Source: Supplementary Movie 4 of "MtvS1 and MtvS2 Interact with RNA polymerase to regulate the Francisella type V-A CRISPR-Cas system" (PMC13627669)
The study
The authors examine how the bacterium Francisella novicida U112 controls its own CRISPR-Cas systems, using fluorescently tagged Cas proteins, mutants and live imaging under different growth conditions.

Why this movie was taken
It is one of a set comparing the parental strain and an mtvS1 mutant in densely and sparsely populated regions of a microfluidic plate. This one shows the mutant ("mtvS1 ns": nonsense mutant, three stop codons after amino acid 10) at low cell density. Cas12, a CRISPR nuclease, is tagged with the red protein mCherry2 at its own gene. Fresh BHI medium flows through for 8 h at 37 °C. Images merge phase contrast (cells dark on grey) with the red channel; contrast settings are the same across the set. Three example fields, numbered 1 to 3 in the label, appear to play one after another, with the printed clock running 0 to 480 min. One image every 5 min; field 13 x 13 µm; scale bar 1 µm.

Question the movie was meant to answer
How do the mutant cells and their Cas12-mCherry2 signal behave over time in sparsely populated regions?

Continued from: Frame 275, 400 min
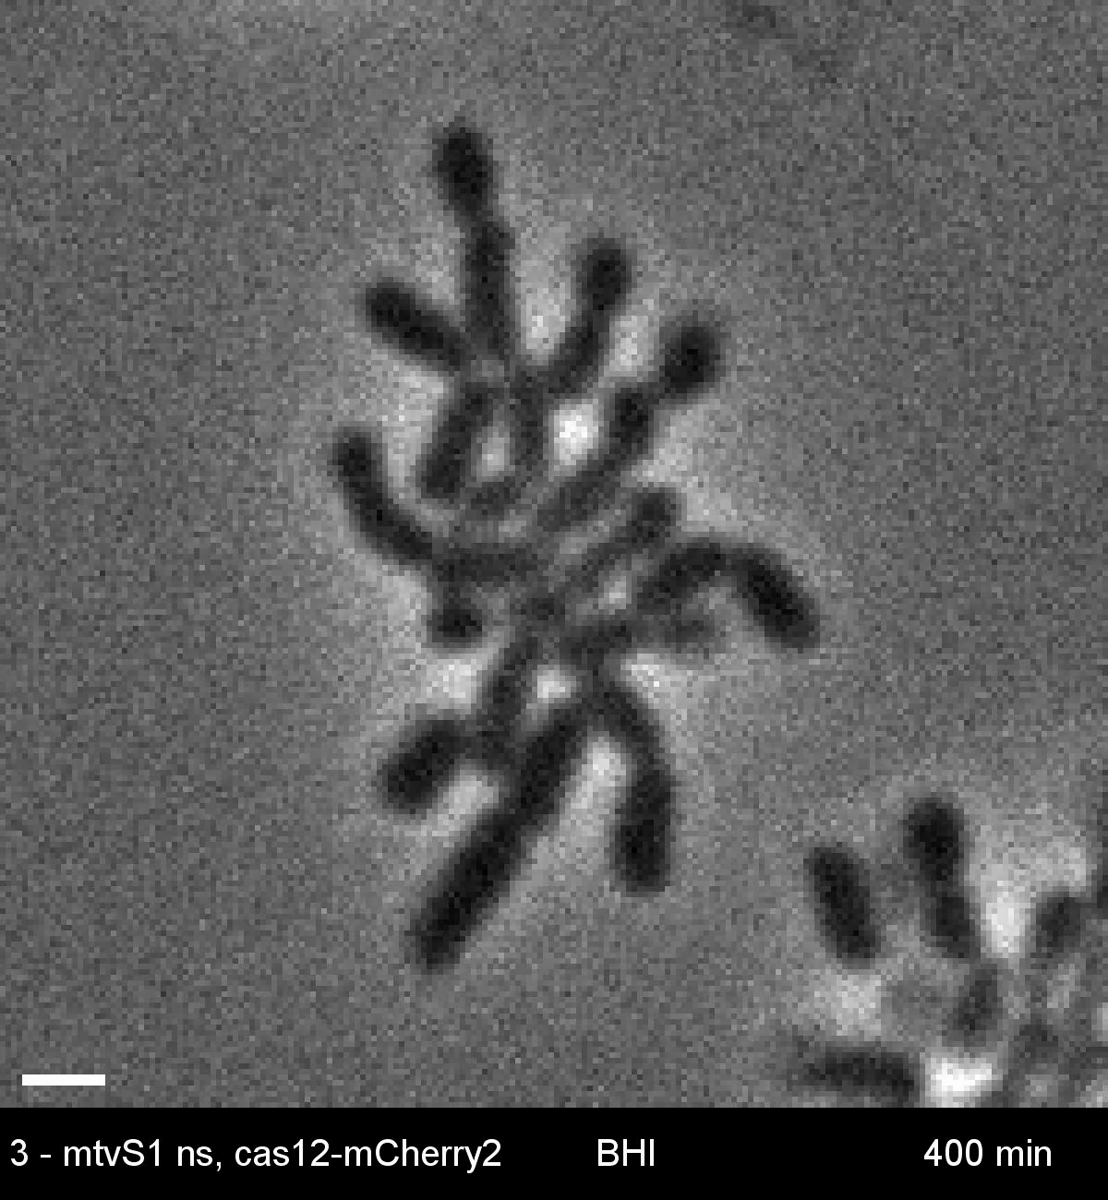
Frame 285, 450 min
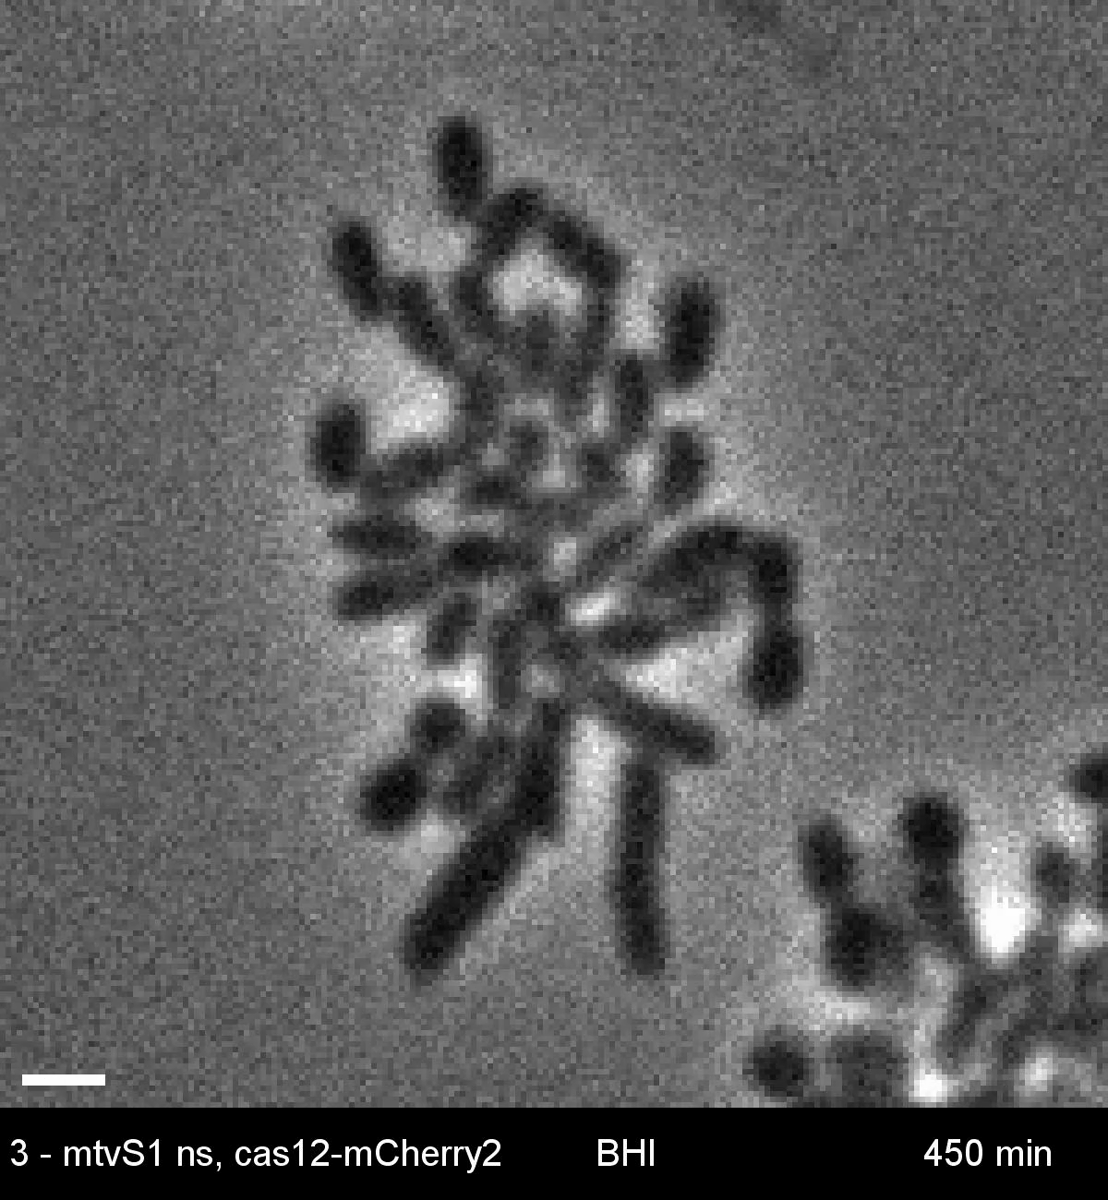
The third mutant colony enters another broad wave of division, rising from a little over 20 attached cells to roughly 35 (overlap makes this approximate), still without visible Cas12-mCherry2. The curved rod on the left flank, which is probably the newcomer, splits by about 410 min. A core rod then wedges between its daughters and the flank fans outward, so growth appears to push cells apart where their contacts are weak. The upper-left rod and its right-hand counterpart divide between 425 and 435 min. The latter's halves hinge until they meet the upper chain, closing a ring.

The long lowest body separates into two rods that slide alongside each other, confirming an end-to-end pair. The outer right-arm rod divides only by 450 min, while a rod at the base reaches about 2.5 µm undivided, so timing stays variable.

In the neighbouring cluster, the blurred cell gives way to compact profiles, probably tilted or upright cells. Cas12 remains below detection even in crowded regions.

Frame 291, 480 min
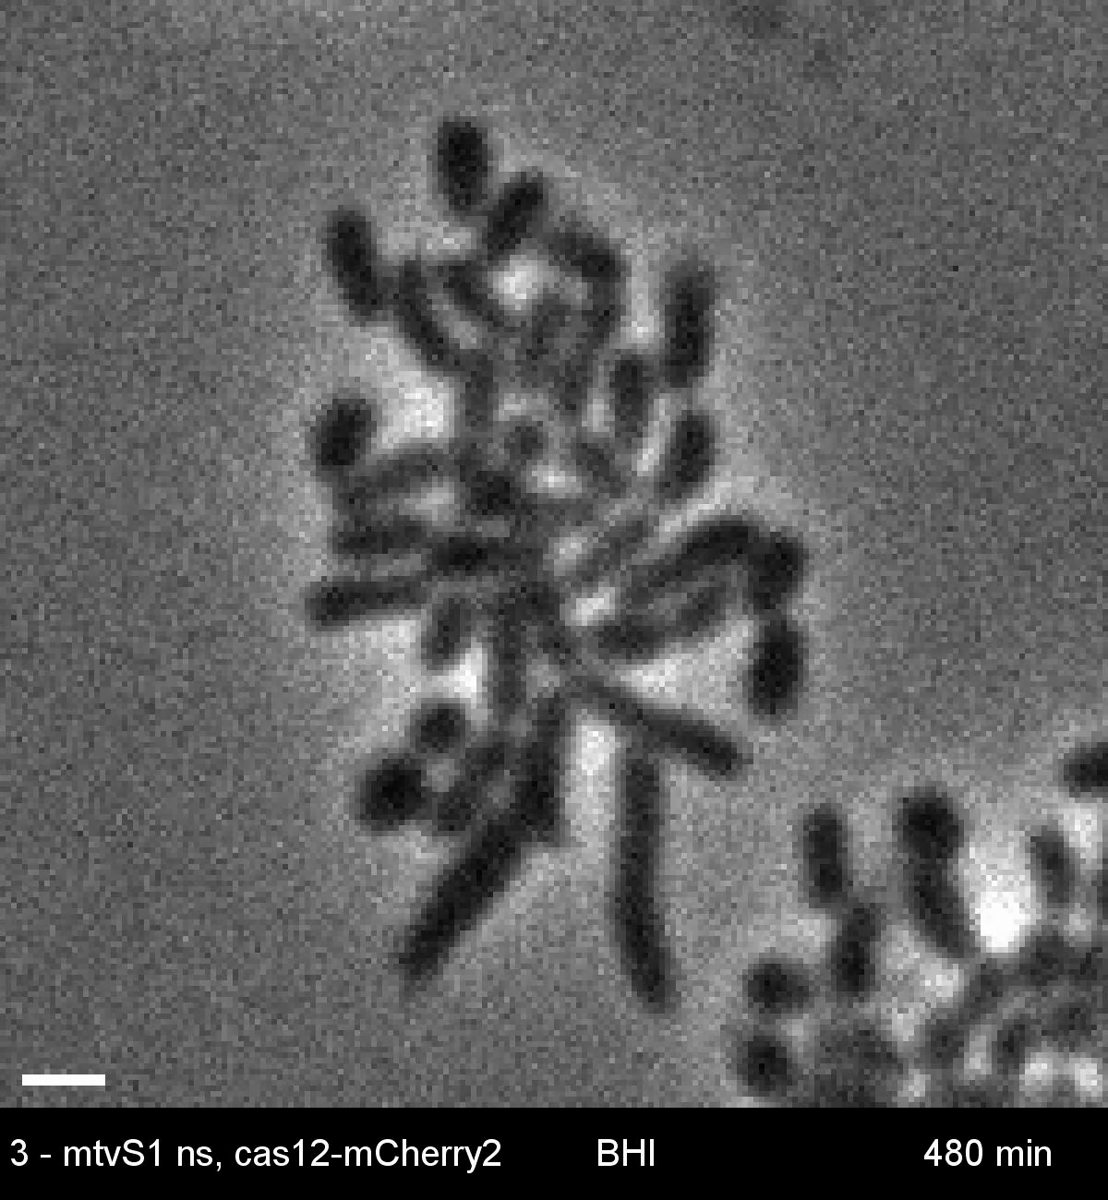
The third mutant colony ends its eight hours with growth clearly slowing: its footprint gains only about a twentieth in 30 min, after about a seventh in the 30 before. The rod angled off the base lengthens only slightly, most of it by 465 min. The long basal rod goes from about 2.65 to 2.95 µm, roughly half its previous gain, and bends slightly without visible separation; it may be delayed in division or already an unseparated pair. These rods lie at the open edge, so overlap cannot explain their slowing. The upper ring opens along its left side as a pole contact gives way and the two rods swing apart, so these attachments are breakable.

In the neighbouring cluster, the compact and blurred profiles abruptly resolve into a narrow rod and a round cell between 460 and 465 min. Overlapping, tilted cells probably slipped apart and one settled flat, too fast for growth alone.

All three colonies slow late, which suggests a shared cause such as nutrient supply, temperature or light exposure. Slower growth dilutes a stable protein less; in *Pseudomonas aeruginosa* it lets CRISPR-Cas complexes accumulate (PMC6234860). Yet Cas12-mCherry2 stays below detection throughout, as in the other two lineages, so synthesis itself is probably low. Only the parental comparison can show whether MtvS1 matters here.

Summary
*Francisella* Cas12 cuts foreign DNA that matches its guide RNA. Since cas12-mCherry2 sits at its native gene, its signal should track Cas12 made minus Cas12 degraded and diluted by growth. Three lone mtvS1 mutant founders in flowing BHI each built a microcolony over 480 min. The first was a pair by 90 min, about eleven cells by 300 and roughly 28 by 480. The second divided by 60 min, had six cells by 185 and about 35 by 415. The third started slowly, pairing only by 125 min, then had eight cells by 285 and about 35 by 450. Colony area doubled about every 75 to 110 min once growth was established, then slowed from about 360 min in the first two fields and about 420 in the third; footprints gained only 10 to 20% in the last hour. Daughters pivoted at touching poles, so chains folded into loops and open lattices whose interiors later crowded, tilted or overlapped (late counts are approximate). mCherry2 never became visible, even when slower growth should have reduced dilution, so Cas12 synthesis was probably low.

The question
In sparse regions the mutant grows and divides for hours, slowing late, with Cas12-mCherry2 below detection. All three fields show this, in isolated and clustered cells alike. For the mutant's visible behaviour the answer is clear. For MtvS1's role it is partial. In the companion movies at the same contrast, dense parental fields become visibly fluorescent by 480 min, so the reporter can be seen; dense mutant fields do not, and sparse parental fields show no clear rise. MtvS1 therefore appears needed to raise Cas12 when cells are dense, while at low density the two strains look alike. Density-dependent CRISPR control is known elsewhere: quorum sensing raises CRISPR-Cas expression in *Serratia* (PMC5179492). Two limits remain. The mutant images contain no fluorescence at all, not even the speckle seen in parental ones, so the display floor hides dim signal and low is not zero. The sparse parental fields are also much fuller by the end, partly through arriving cells, so local crowding is not matched.

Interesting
First, all three colonies slow late, and so does an isolated cell in field 1, which gains only about a quarter in length from 385 to 480 min. Crowding alone cannot explain that. Depleted medium or oxygen, temperature or light stress could; I am fairly sure of the slowing, unsure of the cause. Varying flow rate and light dose, beside the parent, would test it.

Second, sister cells stay joined near their poles and hinge, yet contacts sometimes open abruptly (field 2, 435 to 445 min; field 3, by 480). Pole-localised adhesion or incomplete separation could explain this. I am fairly sure of the hinging, unsure of the cause; membrane and surface-polysaccharide staining, or adhesion mutants, would test it.

Third, division timing is loosely tied to length: some rods exceed 2 µm undivided while shorter relatives split, and one nears 3 µm in field 3. Division-machinery assembly may vary between cells, though unseen septa could mimic this. My confidence is moderate; FtsZ and membrane labels with lineage tracking, including in the parent, would decide.

Fourth, cells appear to tilt up, settle flat, vanish or arrive near colonies. This could be dispersal under flow, but delivery from upstream is equally possible, so confidence is low. Three-dimensional imaging and differently labelled mixed strains could distinguish them.

